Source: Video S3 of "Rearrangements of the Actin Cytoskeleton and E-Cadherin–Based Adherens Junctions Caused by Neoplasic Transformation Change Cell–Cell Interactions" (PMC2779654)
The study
The authors compare a nontransformed rat liver epithelial cell line (IAR-2) with transformed lines derived from it, looking at the actin cytoskeleton, E-cadherin-based junctions and how living cells behave when they meet their neighbours.

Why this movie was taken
It is one of a set of time-lapse recordings of sparse cultures, one per cell line (IAR-2, the chemically transformed line IAR-6-1, and IAR1170). This one shows IAR1170 cells, clone H5, made by retroviral infection of IAR-2 cells with the oncogene N-RasG12D. No drug treatment is mentioned. Single panel, greyscale transmitted light, with no fluorescent marker described; the exact optical mode for this movie is not stated. Images were taken every 5 min for 425 min, and a clock in minutes is printed at top right (0 to 425 min). No scale bar is visible in the frames shown.

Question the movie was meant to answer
How do these cells behave over about 7 h in sparse culture, at their edges, in their position and in their contacts with neighbouring cells?

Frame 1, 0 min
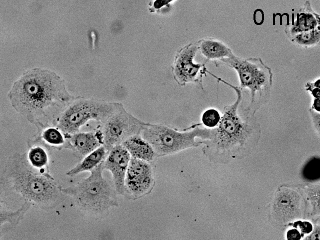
These are rat liver epithelial cells carrying N-RasG12D, a Ras locked in its GTP-bound, active state. In nontransformed epithelia such as the parental line, E-cadherin joins neighbours through catenins to actin, and actin bundles running along the cell margin help hold cells in quiet, cohesive islands. Active Ras can signal through Raf-ERK and PI3K-Rac, favouring Arp2/3-driven protrusion and remodelling of junctions and substrate adhesions. The recording asks whether these cells still make contacts, and whether those contacts hold cells in place.

At the start, the culture is neither a tight sheet nor fully scattered. Cells in the large group still touch, some along broad borders, but gaps remain between them and several meet only through narrow extensions. The upper cells form an open arc, and the cell below them reaches toward one through a long, beaded process, either a stretched remnant of an earlier contact or an exploratory extension. Thin, spread lamellae with irregular, dark-rimmed free edges suggest ruffling, while tapered cells suggest polarization. The compact round cells beside the spread ones could be in mitosis, poorly attached or dying. Transmitted-light contrast shows cell outlines, not cadherin, so junction strength must be judged from how contacts behave over time.

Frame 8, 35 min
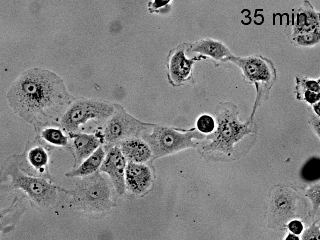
The RasG12D cells are exchanging contacts in the upper arc while most of the large group holds its arrangement. The beaded thread from the lower cell toward the left arc cell thins and breaks between 10 and 20 min, and its stubs shorten over the next 15 min. This favours the earlier idea of a stretched remnant over an exploratory extension. The lower cell's thicker process stays linked to the right arc cell and straightens, as expected if that link carries tension.

The right arc cell advances its ruffled outer edge while its lower sheet narrows around this strand, and its link to the middle cell draws out. The lower cell, meanwhile, spreads a rounded lamella into the space beside its process within about 10 min. Probably Rac-Arp2/3 actin assembly drives these edges and actomyosin shortens the stubs. Contacts still form tethers, but they do not stop protrusion; whether cadherin holds them cannot be seen here.

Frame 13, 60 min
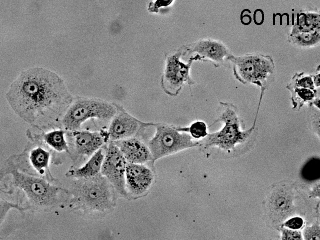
The RasG12D cells keep remodelling their edges faster than they rearrange as a group. The right arc cell changes its direction of spreading: from 45-50 min it puts out a new ruffled lamella on its inner, lower flank, its nucleus shifts slightly toward the middle cell, and the neck between them shortens. Protrusion is therefore not locked into one front, consistent with Rac-Arp2/3 activity appearing at new sites. Its strand to the lower cell thins but survives, so this contact outlasts considerable stretching.

The lower cell loses much of its upper lamella, and its margins bow inward between the remaining processes. Contractile tension between adhesion sites would explain that shape.

The round cell beside it blebs at about 45 min, then shifts toward the large group and becomes slightly angular, with a dark strand leading to it. Blebbing implies cortical contraction, but could mean motility, respreading or early death; no division has occurred. The large group mostly stays in place.

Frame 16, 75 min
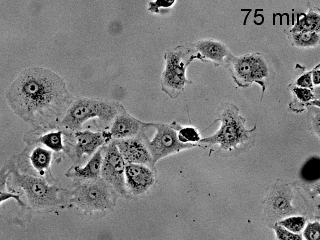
The RasG12D cells now lose the last visible link between the right arc cell and the lower cell. The strand thins to a thread by 70 min and breaks before 75 min, leaving a tapered stub on the arc cell and a hooked one on the lower cell. The arc cell withdraws its outer lamella and its body shifts toward the middle cell, while its inner, lower ruffle persists. Contraction and this shift probably overstretched the strand; active severing or loss of adhesion is also possible. The contact delayed separation but did not prevent it.

The lower cell rebuilds the upper lamella it had lost, beginning by 65 min, before the break, so release of the strand did not trigger this protrusion.

The round cell moves against the nearest cell of the large group and becomes elongated and angular by 75 min. That favours motility or respreading over death, though being pulled in along its strand could look similar. Most of the large group stays put.

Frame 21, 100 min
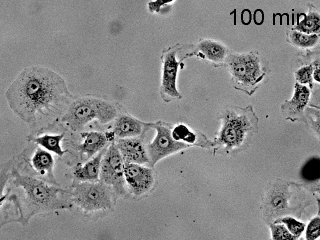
The RasG12D cells turn from breaking a contact to respreading. Both former partners take up their stubs: the right arc cell's tapered stub folds into a thick dark ridge at its margin by about 85 min, and the lower cell's hook shortens away. The arc cell extends its inner, lower ruffle, while the lower cell's lamella swings toward the side that carried the hook, fanning out by 90-95 min and starting to fold back by 100 min. Renewed Rac-Arp2/3 actin assembly, perhaps aided by released tension, would fit, but neither cell travels far.

The left arc cell instead narrows into a dense rod, losing its spread inner margin while keeping its beaded link to the middle cell; contraction or weakened adhesion could do this.

The round cell remains compact, but a thin sheet appears beside it from about 90 min, reaching toward the lower cell. If it owns that sheet, respreading gains support. The large group's interior holds, while its lower-left edge spreads a broad lamella.

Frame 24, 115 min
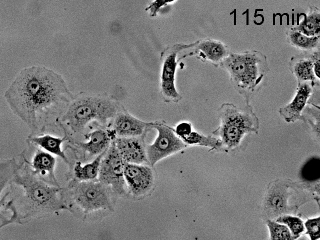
The RasG12D cells re-form a contact that broke 40 min ago. The right arc cell's lower ruffle and the lower cell's upper lamella advance toward each other and meet at a narrow tip around 110 min; by 115 min a fine strand spans the gap. The lower cell then opens another lamella beside this site, so touching has not silenced protrusion along its nearby edge. Probably Rac-Arp2/3-driven edges find each other and adhere locally, but the meeting has not widened into a broad border. Whether cadherin joins it is unknown.

The compact cell resolves into two parts: a round, dense body and a granular one that flattens from about 105 min into the thin sheet, which now overlaps the lower cell's margin. This supports respreading of that part. The round part could be a second cell, perhaps a sister, or a large bleb; no division is seen.

The left arc cell stays rod-like and linked, and the large group's interior holds.

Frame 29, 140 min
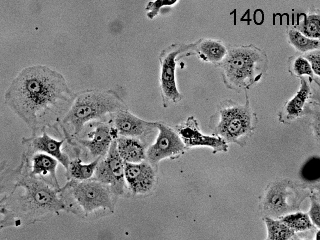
The RasG12D cells keep their re-formed contact as a narrow bridge while protruding around it. The strand between the right arc cell and the lower cell lasts all 25 min and straightens without widening, so it probably bears tension but has not matured into a broad junction. The lower cell throws its lamella out to the side facing the large group, reaching furthest at about 125 min, then draws much of it back as the edge folds. The right arc cell gains a ruffled sheet on its inner flank. Both cells make most of this new edge beside the strand rather than along it, consistent with shifting Rac-Arp2/3 activity and local adhesion.

The compact pair is clearly alive and respreading. The round part grows irregular ruffles or small blebs from 120-125 min and loses its round outline by 140 min, merging visually with the elongated part into one dark body ruffling at both ends. That weakens the idea of a dying cell and favours a single cell, though two overlapping cells remain possible. The large group's interior holds.

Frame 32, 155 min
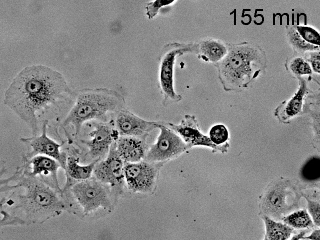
The lower RasG12D cell abandons its spread shape and rounds up within about 15 min. By 145 min it has drawn in its lamellae and become angular; by 150 min it is a thick diamond with fine retraction fibres and a visible nucleus, and by 155 min it is a smooth sphere against the elongated cell. Its strand to the right arc cell survives to 150 min and is gone at 155 min, so this re-formed contact fails during rounding, probably as cortical contraction and weakening substrate adhesion pull the body away.

The fast, smooth rounding without blebs suggests entry into mitosis, when cells typically disassemble focal adhesions and RhoA-driven actomyosin stiffens the cortex. Detachment or early death remains possible; chromosomes or a cleavage furrow would decide.

The right arc cell keeps its lower lamella after the break, so its spreading does not depend on that contact. In the far-right group, an upper cell also contracts abruptly into a dense spindle by 155 min, while the large group's interior holds.

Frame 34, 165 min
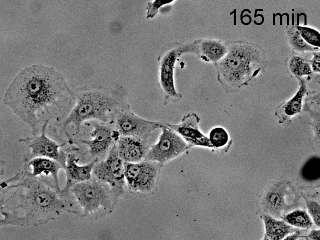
The rounded RasG12D cell holds a smooth spherical shape for at least 10 min, suggesting a stable, tense cortex. It does not bleb, fragment or respread, which keeps mitotic entry the favoured explanation over early death. No chromosome plate or furrow is resolved, however, so simple detachment remains possible. It stays against the elongated cell, though adhesion and mere proximity look the same here.

That elongated cell keeps remodelling at both ends: its ruffle on the arc-facing side gathers into a looped lamella with a thick, probably folded rim, while the sheet beyond the sphere shrinks to a narrow curved fold. The right arc cell's dark lower ruffle gives way to a thin, flat lamella that advances slightly into the space left by its lost partner. Rac-Arp2/3-driven spreading probably continues there without a contact to guide it. The rod-like cell stays linked to the middle cell, and the large group keeps its arrangement.

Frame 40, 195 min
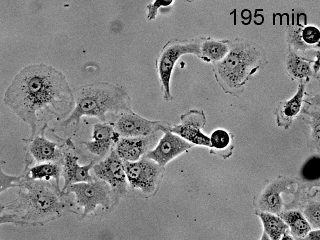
Two RasG12D cells are now rounded and in mitosis, with neither dividing yet. In the far-right group, the dense spindle cell shortens from about 175 min and is a smooth sphere by 180 min; from 185 min a dark bar crosses its centre between two pale zones. The lower cell, spherical for 40 min, shows a similar bar at 190-195 min. Such bars are best read as metaphase plates seen edge-on, so simple detachment has become an unlikely explanation. RhoA-stiffened cortices probably hold the smooth, bleb-free shapes while kinetochores attach.

The left arc cell reverses its contraction: its body flattens, its outer lamella widens and its narrow link to the middle cell broadens into a band, while its free lower end tapers. Contact is therefore compatible with renewed spreading, probably driven by Rac-Arp2/3. The elongated cell's looped lamella flattens into a broader sheet, and a ruffled sheet regrows beyond the sphere.

In the large group, the uppermost cell fans a lamella into open space and a slit between lower-left neighbours shrinks, yet nuclei barely move: edges remodel while positions hold.

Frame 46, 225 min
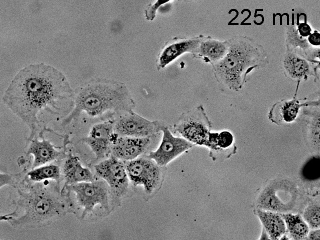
Both rounded RasG12D cells begin to cleave, as their chromosome bars had predicted. The lower sphere lengthens by 205 min and is pinched into two lobes at 210 min, about 55 min after rounding. The far-right sphere is two small spheres by 215 min, roughly 35 min after rounding. A RhoA-driven actomyosin ring probably cuts these furrows, but the final cut, abscission, cannot be resolved here. The far-right spheres sit side by side as distinct bodies. In the lower pair, the inner lobe beside the elongated cell turns small and squarish by 225 min and stays pressed against the larger, rounder outer lobe, so whether two separate cells have formed is still open.

Nearby, contacts keep becoming tethers. In the far-right group, a cell spreads a curved lamella away from its upper neighbour as the neck between them thins to a still-intact thread, consistent with protrusion opposite a contact under tension. The left arc cell pulls in its free tail, mostly after 215 min, and shortens toward the middle cell, so its junction outlasts its substrate anchorage at the tail. The elongated cell's lamella widens, while the large group largely holds position.

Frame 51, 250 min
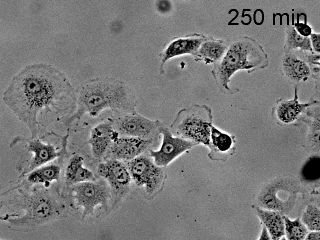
The two divisions now take different courses. In the far-right group the sisters remain separate: one has flattened into a granular, angular cell while the other is still a dense oval. Beside the elongated cell the furrow seems to give way instead. The inner lobe widens into a wedge by 240 min, and by 250 min the notch between it and the outer lobe has largely filled, leaving an almost continuous drop-shaped body. Regression of a furrow before abscission would do this; an inner daughter sliding under its sister would look similar.

The far-right tether breaks. Its knobbed tip still reaches the upper neighbour at 240 min, but by 245 min the tip has faded and drawn away, and by 250 min a clear gap separates a short, thicker stub from that cell. Loss of the upper attachment under tension would explain the recoil. The released cell also folds back its lamella and keeps another process toward a neighbour on its other side.

The right arc cell polarizes: its lower margin bows into a concave arc while its outer lamella forms a broad ruffled front. Rac-Arp2/3 protrusion opposite a contractile edge would fit, but its nucleus barely moves. The large group's interior holds.

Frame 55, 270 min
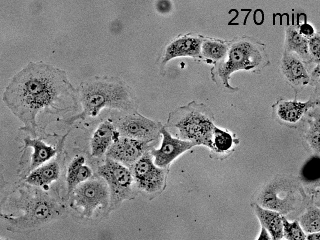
The RasG12D cells strengthen one contact while the remains of another are taken back. In the upper arc, the left cell flattens, revealing its nucleus, and its border with the middle cell grows straighter and clearer until it spans most of that cell's side by 265-270 min. This one-time narrow link has become a broader junction, so active Ras does not reduce every contact to a tether; cadherin's role remains unseen. In the far-right group, the stub of the broken tether fades to a faint line that ends short of the upper neighbour, and its cell barely moves.

The right arc cell repeatedly folds and re-extends its outer lamella without advancing much, while its concave margin and hooked tail persist.

Respreading after mitosis stalls. The dense far-right daughter is still round. Beside the elongated cell, the two lobes have become one compact, drop-shaped body with no notch between them from about 255 min, bearing a small outer protrusion; this favours a regressed furrow, although one daughter lying over the other is not excluded. In the large group, several left-side cells narrow or become angular, probably through actomyosin contraction, but stay in place.

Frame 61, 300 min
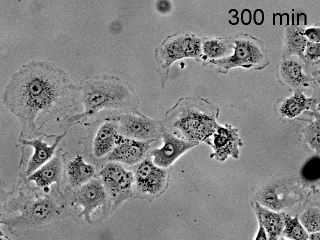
The RasG12D cells that had stalled after mitosis now respread, so the delay was only temporary. Beside the elongated cell, the fused-looking body puts out a thin ruffled sheet by 275-280 min, which becomes a jagged skirt around its still-dense centre by 300 min. The skirt surrounds a single centre; no separate inner daughter emerges beside it, which strengthens the case that the furrow regressed. Falling cortical tension and renewed Rac-Arp2/3 protrusion probably drive the spreading. The dense far-right daughter turns oval, then angular.

The right arc cell abandons its hooked tail: the tip straightens by 275 min, swings abruptly toward the middle cell by 285 min, then lies along that cell's lower side. Loss of tail adhesion followed by contraction would fit. Its body realigns along the arc, but whether this overlap is a junction is unclear. The left arc cell regrows its free tail while keeping its broad border.

The far-right cell that lost its tether turns back toward its upper neighbour, first with the faint remnant and then with a broader process from 290 min; touch is not yet clear at 300 min. In the large group, thin sheets draw back from a smooth, apparently cell-free patch between the left-side and central cells.

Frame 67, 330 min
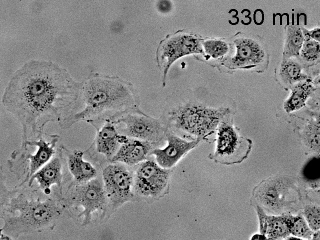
The RasG12D cell whose furrow appears to have regressed changes from spreading all round to spreading mainly away from the elongated, now granular, cell beside it. Its jagged skirt smooths between about 310 and 320 min into one broad lamella with a dark, ruffled rim, so Rac-Arp2/3 activity has probably concentrated at this free edge. The body stays dense, so spreading leads flattening, but two pale areas begin to show inside it by 330 min. The granular cell flattens its folded ruffle into a faint, wide sheet.

The right arc cell withdraws the process lying along the middle cell by about 315 min and becomes oval, ringed by lamella. That overlap therefore did not mature into a broad junction, although a thin sheet still reaches along the middle cell's lower side. The middle cell grows more compact while keeping its border with the left arc cell, whose tail sharpens.

The far-right cell that lost its tether elongates and meets its upper neighbour again by about 315-325 min, making contact at a new, broader end. In the large group, the smooth patch becomes a distinct gap with taut, rounded margins. Retraction of thin sheets under contraction would open it; neighbours stay connected around its rim.

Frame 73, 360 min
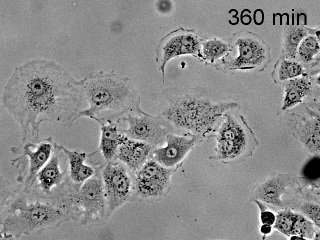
The far-right RasG12D cell that lost its tether at about 245 min now abuts its upper neighbour along a broad, straight border, clear from 340 min. It has lost its narrow shape and become a wide wedge, though a tapered lower corner remains. Cells that separate can therefore meet again and build a wider contact; cadherin's part remains unseen.

The cell beside the granular one finally flattens. Its lamella folds at about 340 min, then reopens along the whole free flank, so Rac-Arp2/3 activity has probably spread along that edge. Its body thins enough by 340-345 min to reveal two adjacent rounded nuclear profiles inside one outline, with no border between them. The earlier furrow, the disappearance of its notch and this pair of nuclei together make it most likely a binucleate cell formed by failed cytokinesis.

The angular cell of the large group shortens and thins its long process toward the granular cell. The gap between left-side and central cells widens, its rim taut against a narrowing cell, consistent with actomyosin contraction.

At the lower-right group, a dense sphere moves up beside a narrowing cell, and a smaller one follows. Their unequal sizes could mean blebbing, death or an abnormal division.

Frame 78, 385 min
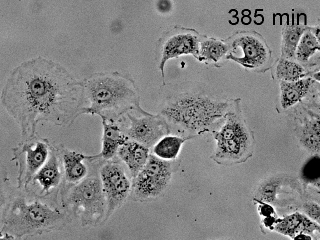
A cell in the large group enters mitosis without first leaving its neighbours. The angular cell keeps a clear nucleus until 375 min, loses its visible nuclear outline by 380 min as it becomes a thick diamond, and is a dense lens by 385 min. This order fits nuclear envelope breakdown alongside RhoA-driven cortical stiffening and loosening substrate adhesion; no furrow is visible yet. It retains a thin strand toward the granular cell.

The binucleate cell smooths its ruffled lamella while its two nuclear profiles stay distinct, side by side and without a cell border between them. That favours two nuclei in one cell over one lobed nucleus or two flattened sisters. The right arc cell reaches around the gap beside the middle cell with a narrow arm. The larger gap within the big group keeps widening, so the left-side cells are held to the centre mainly around its rim.

In the lower-right group, the dense spheres change shape and arrangement between frames, becoming an irregular, knobbly cluster by 385 min. Such violent remodelling could be blebbing before death, but cells also bleb as they respread, so it decides nothing yet.

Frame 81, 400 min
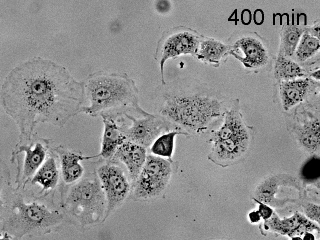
The large group's rounded RasG12D cell has aligned its chromosomes, confirming mitosis. A narrow dark bar appears inside it by 390 min, within about 10 min of the nuclear outline fading, and persists through 400 min with no furrow. This is best read as a metaphase plate seen edge-on, held while kinetochores attach to spindle microtubules and the checkpoint is satisfied. Unlike the earlier spheres, this cell becomes three-cornered, still beside its neighbours and bearing a shortened strand toward the granular cell. Local adhesions or retraction fibres probably pull its corners out against the stiff cortex; which of them are cadherin-based is unknown.

The binucleate cell pushes its lower lamella outward while the flank thins and develops a small spike, so its protrusion shifts again. The right arc cell draws in much of its outer lamella but keeps its curved arm.

In the lower-right group, the knobbly cluster resolves into two dense, angular bodies joined by a narrow bridge by 395-400 min, one with a paler, nucleus-like centre. Two respreading daughters would fit as well as pieces of a dying cell.

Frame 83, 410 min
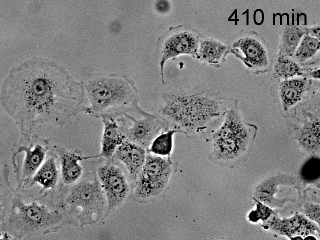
The binucleate RasG12D cell shifts its protrusion again: the thick ruffled rim below flattens and fades, while the small flank spike gives way to a wider lamella with a hooked, folded edge by 410 min. Rac-Arp2/3 activity has probably moved to this flank, with little movement of the nuclei. The 405 min image repeats the 400 min one, so the pause then jump is not biological and this interval holds one true step of about 10 min.

The mitotic cell loses its crisp metaphase bar by 410 min, leaving a vague internal band. The plate may have tilted, or anaphase may be starting; neither separated chromosome sets nor a furrow is clear. Its corners remain anchored beside its neighbours.

The right arc cell broadens its lower, outer side while the gap beside the middle cell narrows. In the lower-right group, one of the two dense bodies becomes granular and thinner against the other. That looks more like respreading than breakdown, though death of part of it remains possible.

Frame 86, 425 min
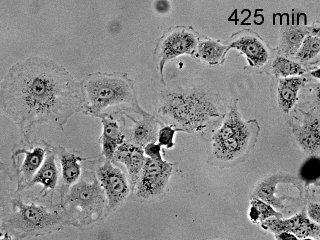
The mitotic RasG12D cell of the large group divides while still attached to its surroundings. It lengthens by 415 min, pinches into two unequal-looking lobes by 420 min, and by 425 min only a narrow neck joins them. The furrow forms about 40 min after the nuclear outline faded, so the blurred plate at 410 min was probably anaphase beginning. A RhoA-driven actomyosin ring likely makes the cut, though the recording ends before abscission. The upper lobe bears a small bleb, common as cortical tension redistributes in cytokinesis, and keeps the strand toward the granular cell; the lower one stays against its neighbour. Cleavage therefore does not release this cell from the group.

The right arc cell closes the slit beneath its curved arm, becoming a crescent, as its outer lamella spreads close to the far-right group; contact there is unclear. The binucleate cell keeps its hooked flank edge, its two nuclei and its position.

In the lower-right group, a granular part flattens beside a persistent dense knob, further weakening death of the whole cell.

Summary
RasG12D cells rebuild their edges and contacts within minutes but travel little. Ruffled lamellae repeatedly advanced, folded and moved to new flanks, probably as Rac-Arp2/3 protrusion competed with actomyosin contraction and changing adhesion. Contacts between spreading cells often stretched into tethers. Links to the lower cell broke at 15-20 min and 70-75 min; one re-formed at 110-115 min and was lost again as that cell rounded by 155 min. A far-right tether broke at 240-245 min, yet the same two cells met again by about 315-325 min and shared a broad border from 340 min. The left arc link broadened from about 195 min into a wide border by 265-270 min without being lost.

The cells also kept cycling, not always successfully. Two rounded cells showed chromosome bars at 185-200 min and furrowed at 210-215 min. The far-right pair separated and respread. The lower cell's two lobes merged by about 255 min and respread as one cell with two nuclei, clear from 340-345 min. A third cell lost its nuclear outline by 380 min, showed a metaphase plate from 390 min and furrowed by 420 min while still attached to neighbours. The large group did not scatter, but a gap opened inside it from about 275-300 min and grew about fourfold between 300 and 400 min.

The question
The movie answers this partly. Edge behaviour is clear: protrusion stays active and keeps changing direction, even beside contacts (115-140 and 385-410 min). Displacement is modest but uneven: several nuclei of the large group end within about one nuclear diameter of their start, whereas the uppermost and lower-left cells move roughly three, about a cell length. Contacts are variable: some break (20, 75, 155 and 245 min), some re-form (115 and 315-325 min), and one broadens steadily (195-270 min). Touching therefore neither reliably stops protrusion nor reliably holds cells together. In the companion recording of nontransformed IAR-2, a four-cell island keeps all its shared borders for 195 min; the chemically transformed IAR-6-1 line shows similar threads and shifting contacts. That comparison fits transformation loosening contacts, but one field per line cannot assign it to Ras. Later work reports both E- and N-cadherin in all IAR1170 clones [PMC4514802], so unstable contact here need not mean lost cadherin; without labels, junction type remains unknown.

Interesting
1. *A division that appears to undo itself.* The lower cell furrows at 210 min, loses the notch by about 255 min and respreads with two nuclei inside one outline. Furrow regression before abscission is the simplest reading; two closely overlapped sisters with an unseen border are possible. Failed cytokinesis can leave binucleate cells [PMC6702736]. One case cannot implicate Ras. Membrane and histone reporters would decide.

2. *Separated partners that meet again.* In the far right, neighbours draw apart into a neck by 120 min, a thread by 215-225 min and a break by 245 min, then rebuild a broad border by 340 min. The break and the return are clear. Whether the cell was guided back, for example by its fading remnant or its other neighbour, or simply wandered back is not. E-cadherin-GFP imaging and thread ablation would test this.

3. *Mitosis with retained attachments.* The cell dividing at 415-425 min stays cornered and linked to neighbours, unlike the earlier spheres. In MDCK cells E-cadherin recruits LGN to orient division [PMC5216124], and in MCF10A cells active Ras severs mitotic retraction fibres [PMC7614879], so either kind of attachment could matter here. Only three divisions were seen, so confidence is low. Cadherin blockade with spindle imaging across many cells could test it.

